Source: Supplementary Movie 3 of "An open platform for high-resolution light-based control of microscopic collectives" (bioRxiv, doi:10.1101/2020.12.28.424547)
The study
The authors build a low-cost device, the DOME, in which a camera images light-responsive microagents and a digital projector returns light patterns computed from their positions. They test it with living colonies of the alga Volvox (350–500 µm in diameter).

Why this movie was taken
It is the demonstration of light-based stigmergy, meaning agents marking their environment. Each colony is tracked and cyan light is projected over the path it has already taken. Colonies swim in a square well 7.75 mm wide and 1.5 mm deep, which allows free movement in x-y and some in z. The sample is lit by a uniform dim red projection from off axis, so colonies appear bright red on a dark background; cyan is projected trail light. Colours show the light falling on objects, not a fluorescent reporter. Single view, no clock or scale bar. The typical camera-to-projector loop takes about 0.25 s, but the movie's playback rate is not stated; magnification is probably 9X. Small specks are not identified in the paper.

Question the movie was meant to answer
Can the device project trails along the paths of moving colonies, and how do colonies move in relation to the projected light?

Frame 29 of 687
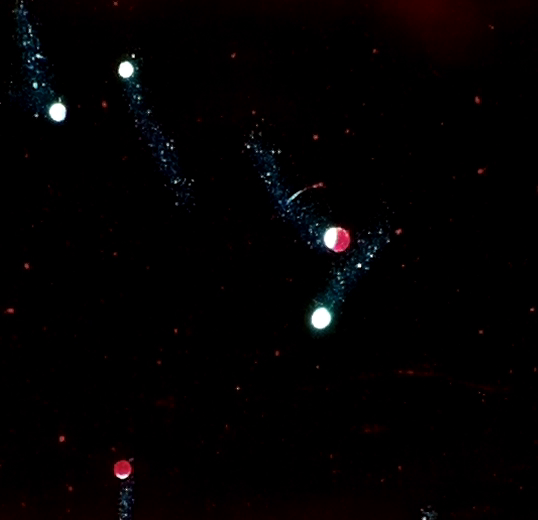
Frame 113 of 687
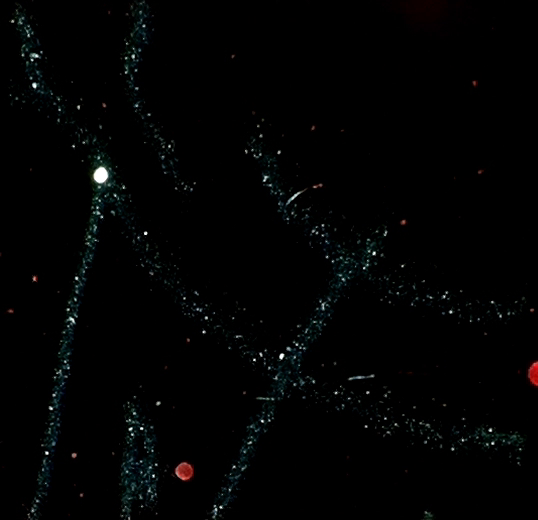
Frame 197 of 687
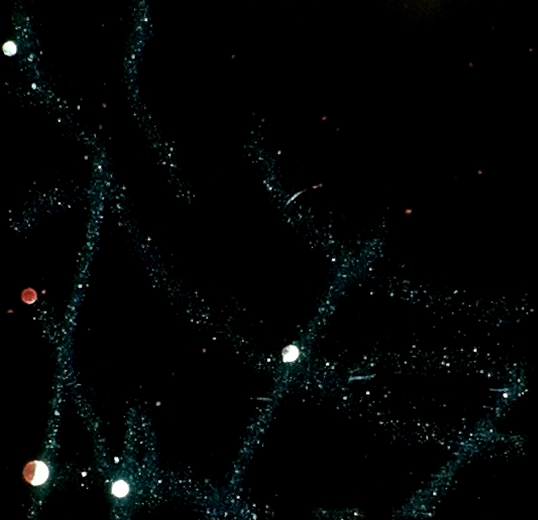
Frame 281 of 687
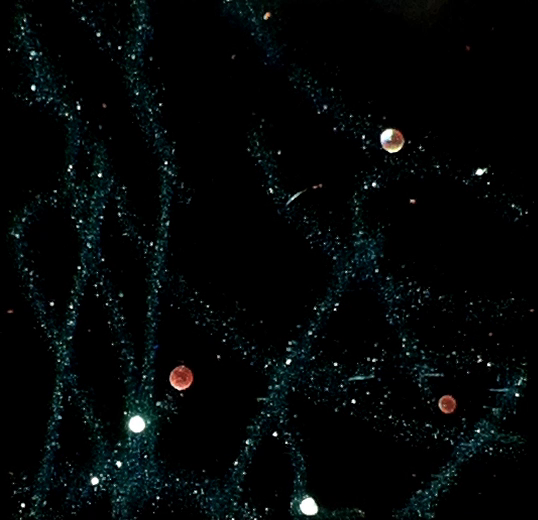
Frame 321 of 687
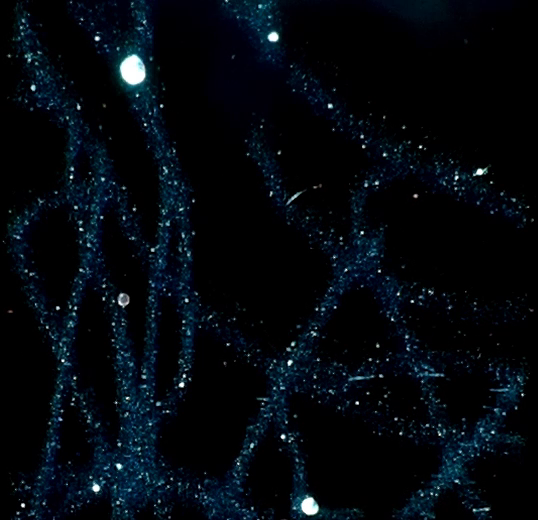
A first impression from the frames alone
Pauses on lit marks are followed by changes of heading: a possible stop-turn-go response. Frames show a lower colony halting, then doubling back beside its own track; another halting on an older trail and leaving sideways; and a third curving in, pausing at the junction and leaving toward the lower right. The notes treat speed and steering separately. Inference: light may trigger reorientation, so marks would redistribute colonies by random turning rather than by guiding them along trails. Spontaneous turning at low speed remains possible.

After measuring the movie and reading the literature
Light onset slows Volvox but rarely turns it
In this movie two of nine colonies that paused on projected light left in a sharply different direction, but when light is switched on colonies in the paper's other movies, they slow down without turning more than comparison colonies.

The first reader proposed that colonies stopped by light then turn, so marks scatter them. Said first: the decisive comparison, lit against unlit pauses, cannot be run. This movie has no unlit pauses, and the other movies have very few.

I tracked colonies in every available frame (every second file frame). Two of three examples hold. The lower-left colony stands still for about 22 frames (roughly 6 s, time base inferred from Fig 2f) and leaves at 144 degrees to its arrival. The upper-left colony halts on an older trail and leaves at 150 degrees. The junction colony changes heading by only 2-5 degrees across its pause; its curve was made earlier while swimming.

Across 11 measurable pauses the median turn is 34 degrees, against about 15 for uninterrupted swimming (p=0.007, pauses taken as independent). But all three turns above 90 degrees come from two of nine colonies. The trail overtakes a slowing swimmer, so a stopped colony becomes lit because it stopped; light does not clearly precede slowing.

Imposed light is the better test. In Movie 4, pulses roughly halve the speed of targeted colonies, yet colony-median turns are 16 degrees in 19 targeted and 23 untargeted colonies (p=0.98); 4 of 62 targeted and 3 of 97 untargeted events exceed 60 degrees. At sustained onset in Movies 1 and 2, speed falls to 0.3-0.4, but only 1 of 27 onsets exceeds 60 degrees. Medians are 19 and 11, against speed-matched sham values of 18 and 36. Onset-triggered stop-turn-go is not supported.

Some measurements go the other way. In Movie 2, colonies that stop while already in steady light turn a lot: 15 of 32 windows exceed 90 degrees, and 8 of 17 without a near neighbour. In Movie 1, 4 of 10 lit pauses exceed 90 degrees. Movie 4's only two turns above 90 degrees are in targeted events. So turning does accompany some stops. Whether light matters to that, or any slow colony turns, is untested: Movies 1 and 2 have five unlit stop windows in all.

The slowing is in the source paper's text and Movie 3 caption; its Figs 1 and 2 and the Supplementary Information contain no turn angles. Stopping at a light step, then sinking posterior first and recovering, is known in V. rousseletii (PMC2920248). What is left is narrow: long stops may erase heading. In Movie 3 the four longest gave 17, 54, 144 and 150 degrees, with no significant duration trend (rho 0.45, p=0.16). Gravity righting is inference; depth and body axis are not visible.

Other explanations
A. General stop-turn-go at light onset: predicts more turning at imposed onsets. Came out against in Movies 1, 2 and 4. About 7%.
B. Heading is lost during long stops or under sustained light, not at onset: four longest Movie 3 pauses gave 17, 54, 144, 150 deg; Movie 2 steady-light stops 15 of 32 >90 deg. Duration trend not significant. About 20% as a repeatable light effect.
C. Low-speed turning regardless of light: slow colonies turn more. Unlit stops too few to decide (Movie 2: 1 of 3 >90 deg; Movie 1: 0 of 2). Live, and not separable from B here.
D. Slow-therefore-lit: the trail lags fast swimmers and catches slow ones, so stops look lit. None of 201 poorly lit samples is below 1.2 px/frame; light-speed correlation is strongest at lags -1 and 0 (-0.31, -0.30), so light does not clearly lead. Undermines causal reading of Movie 3, but not the Movie 4 slowing.
E. Contact with debris, floor or another colony: specks near several stops, but trail light itself reveals specks, so undecided; neighbours do not account for the Movie 2 stops.
F. Spontaneous turning: uninterrupted swimmers exceed 90 deg in 2-7% of windows.

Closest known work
PMC2920248 (Ueki 2010, V. rousseletii; opened, passages), the nearest: a dark-light step lowers speed whatever the swimming direction; anterior flow reverses 2-3 s and recovers; stopped spheroids sink posterior first, then accelerate to the light. Same: stop then go, with redirection toward a light source. Different: directional light, no trail, no turn angles across pauses in the passages read. Left as new: only the untested idea that long stops on self-made light erase heading.
PMC8547699 (Tetrabaena; opened, passages): separates photoshock stop from phototactic turning in V. rousseletii; measures heading before and after a flash (Chlamydomonas 136 +/- 48 deg). Same kind of measure, other organisms.
PMC11009755 (Bio-DOME; opened, passages): Volvox mentioned as the original agent; no trail or turn result found.
PMC7616094, PMC7616084 (adaptive phototaxis of Chlamydomonas and Gonium; not opened, abstracts in search).

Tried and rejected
First tracker broke up at touching colonies and picked up specks; replaced by a stricter one keeping moving tracks. Thresholds of 0.8, 1.2, 2.0 px/frame and arms of 10, 15, 25 px do not change the picture, though the 0.8 setting leaves only 8-9 pauses. Unlit pauses as controls: none in Movies 3 and 2 by the pause criterion, 2 in Movie 1, 3 in Movie 4, too few. Positive control: the same turn measure gives 144 and 150 deg for the two visible examples and 85 deg for the curved lit run. Crowding as the explanation of Movie 2 turns after stops: tested and not supported (isolated 83 deg, near neighbours 72 deg). Speed mismatch as the reason Movie 2 onsets turn less than sham: speed matching leaves 11 against 36 deg; still not read as straightening by light, because size, crowding and species of track were not matched and lights there are green, blue or cyan. Window samples from one colony are not independent.

